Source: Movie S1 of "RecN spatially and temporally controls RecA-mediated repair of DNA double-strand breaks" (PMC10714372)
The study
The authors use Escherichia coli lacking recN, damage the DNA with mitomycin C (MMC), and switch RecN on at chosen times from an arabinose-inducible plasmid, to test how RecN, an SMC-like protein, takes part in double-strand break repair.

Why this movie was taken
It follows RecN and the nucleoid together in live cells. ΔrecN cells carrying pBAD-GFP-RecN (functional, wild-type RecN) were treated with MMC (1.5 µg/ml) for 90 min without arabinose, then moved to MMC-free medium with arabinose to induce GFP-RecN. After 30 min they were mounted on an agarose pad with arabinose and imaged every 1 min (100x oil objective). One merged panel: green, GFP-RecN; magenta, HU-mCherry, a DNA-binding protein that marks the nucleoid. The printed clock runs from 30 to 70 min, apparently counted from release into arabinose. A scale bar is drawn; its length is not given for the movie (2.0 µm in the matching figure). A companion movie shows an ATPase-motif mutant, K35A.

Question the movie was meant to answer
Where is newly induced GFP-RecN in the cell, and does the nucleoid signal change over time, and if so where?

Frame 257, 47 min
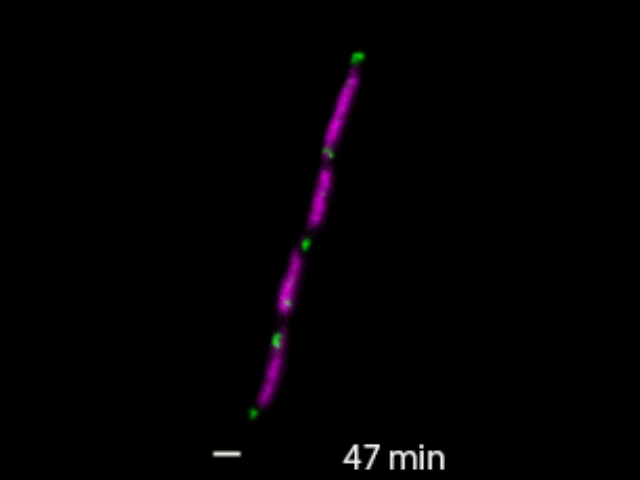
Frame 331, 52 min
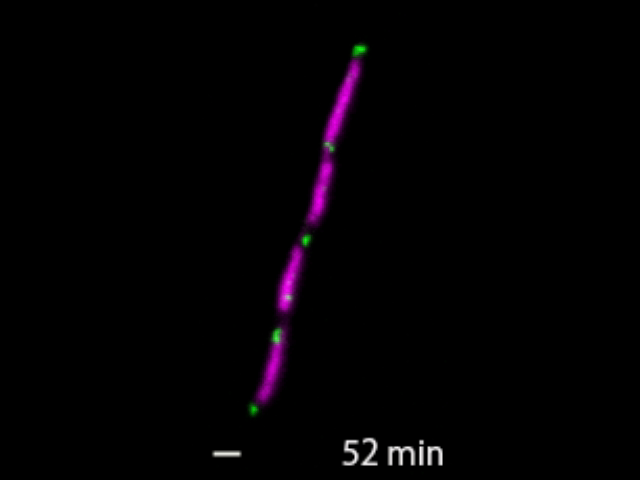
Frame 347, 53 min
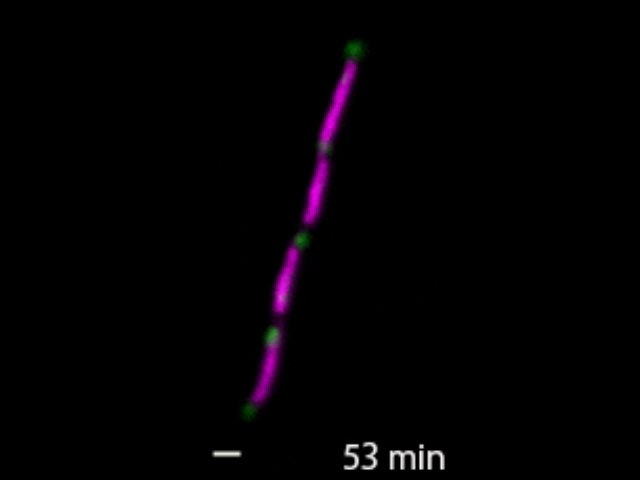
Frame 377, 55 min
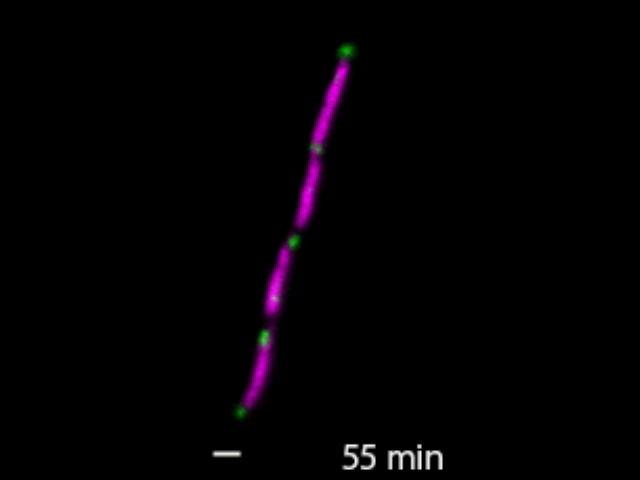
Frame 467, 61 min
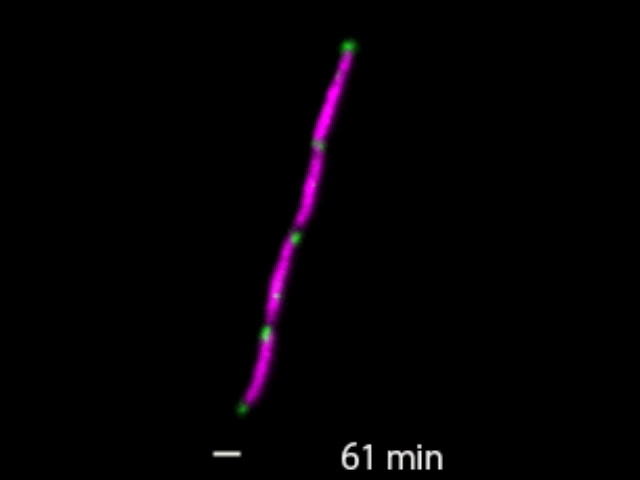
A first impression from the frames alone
Separate nucleoids become a near-continuous chain past fixed RecN clusters, gap by gap. Seen: four HU-mCherry masses with clear gaps become a chain with only shallow dips. The first gap fills from about 45 min, and the central and last gaps gain mostly after 57 min, while RecN clusters keep their relative positions and the filament does not shorten. Established: earlier work says RecN helps merge segregating nucleoids after MMC but did not appear able to re-pair fully segregated ones (PMC5343486). Inference: if these are truly separated chromosomes, reunion here would go beyond that limit. Staggered timing suggests local control rather than one global switch. Fragmented nucleoids regaining continuity, or general decompaction, remain alternatives.

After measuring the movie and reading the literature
Nucleoid gaps fill, but so do poles
In one damaged E. coli filament given the repair protein RecN late, all three dark gaps between its DNA masses fill, as the paper reports, but the DNA-marker signal also enters both empty cell ends over the same period, so this movie alone does not show separated chromosomes being rejoined at RecN clusters.

What this movie cannot test comes first: one filament, no labelled loci, no DNA dye, no uninduced control. It cannot show that chromosomes pair, that the added HU signal is DNA, or that RecN causes the change in this cell.

A bacterium lacking RecN and hit with mitomycin C grows into a filament whose DNA looks broken into masses. The movie follows one after RecN is restored. The first reader saw the masses join gap by gap and asked whether separated chromosomes were reunited.

The joining is real in 3 of 3 gaps of 1 of 1 filament. HU relative to flanking nucleoids rises from 0.19, 0.02 and 0.03 at 30 min to 0.69, 0.58 and 0.65 at 70 min. RecN foci keep their relative positions while the filament lengthens. Saturation, focus, bleed and display offset do not explain it. In the one K35A filament, 3 of 3 troughs deepen.

Staggering is modest. The central and lower gaps rise together (half-rise 62 min each); the upper leads by 7 min but started partly filled. Three gaps cannot establish local control.

Filling is also not confined to gaps. Both poles fill, from 0.02 to 0.35 and 0.26 of core, half-rise 60-62 min; neither K35A pole does. The paper regards polar RecN as probably inactive, so repair at that spot is an unlikely cause. Edges move inward at gaps and outward at the ends, as lengthwise spreading would give.

Three measurements weaken that reading. Once the shared slow rise is removed, poles and gaps are essentially uncorrelated. Total HU rises about sixfold, and uniform cell fill describes the profile as well as spreading. Fitted to the interior alone, that fill predicts the top pole within 16% but overshoots the bottom by 52%. K35A does not settle this, because its HU barely rose. I therefore put spreading at about 45% and free HU at about 40%.

The main event is already published: HU recovery at RecN-occupied gaps in this very filament (Fig 5B), with population counts against K35A (Fig 5C). The authors argue the gaps hold loosened DNA, which removes the premise of full separation. There is no evident conflict with PMC5343486, where loci regress as nucleoids merge.

Verdict: observation confirmed and published; reunion of separated chromosomes not shown; staggered local control weak. What is left is a caution: the HU signal rises at the poles too. A DNA dye plus free mCherry in several wild-type and K35A filaments would decide its meaning.

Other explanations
1) Rising free or loosely bound HU-mCherry fills the cytoplasm (about 40% as main cause, raised from 30% after). For: about 6-fold HU rise; base profile plus uniform fill leaves residual 0.101 against 0.110 for axial blur; fitted to the cell interior alone it predicts the top pole at 70 min within 16% (1591 against 1368). Against: it overpredicts the bottom pole by 52% (1612 against 1059); HU roughly tripled by 46 min with little filling. In K35A total HU rose only about 1.5-fold and then fell, so K35A does not exclude this rival. 2) Purely gap-local restoration by RecN, the authors' reading (about 10% as a complete account). For: RecN in every gap, RecA in gaps, K35A fails. Against: poles, whose RecN the paper calls likely inactive aggregates, also fill; the gap with the weakest RecN fills first (n=3). It may coexist with either above. 3) Re-pairing of truly separated sister chromosomes (under 5%): fixed relative positions, and the authors see weak HU in gaps. 4) Display, saturation, defocus or bleed as whole cause (under 5%): tested and insufficient. 5) Staggered local control: weak; one early gap of three, and it began at 0.19 rather than 0.02.

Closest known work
Nearest: PMC10714372 (source, opened): same filament, same gap filling, K35A control; what is left is the unremarked polar HU signal and the timing of 3 gaps in one cell. PMC5343486 (passages read): MMC-treated wild-type cells merge segregating nucleoids about 10 min after MMC, needing RecN and RecA; it infers RecN cannot re-anneal fully segregated chromosomes. There loci regress toward one focus; here masses stay in place and gaps fill. PMC10165496 (passages read): RecN-dependent compaction and later recovery after MMC; no delayed induction. PMC12462666 (passages read): RecN/RecA supercompaction after ciprofloxacin, the opposite direction; cites compaction followed by decompaction after MMC and UV. PMC13235916 (passages read): apparent follow-up citing the delayed-induction rescue; no gap time-lapse in the passages.

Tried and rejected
Constant ratio plus display offset (poor); saturation; defocus; GFP bleed. Minute-scale coupling of poles and gaps was sought and not found. Pedestal against blur did not discriminate, and the interior-only pedestal fit predicted the top pole fairly but not the bottom. Strong staggering reduced to one earlier, initially fuller gap. Six searches showed no report, in the titles and openings returned, of poles and gaps filling together after delayed RecN; ten were allowed.

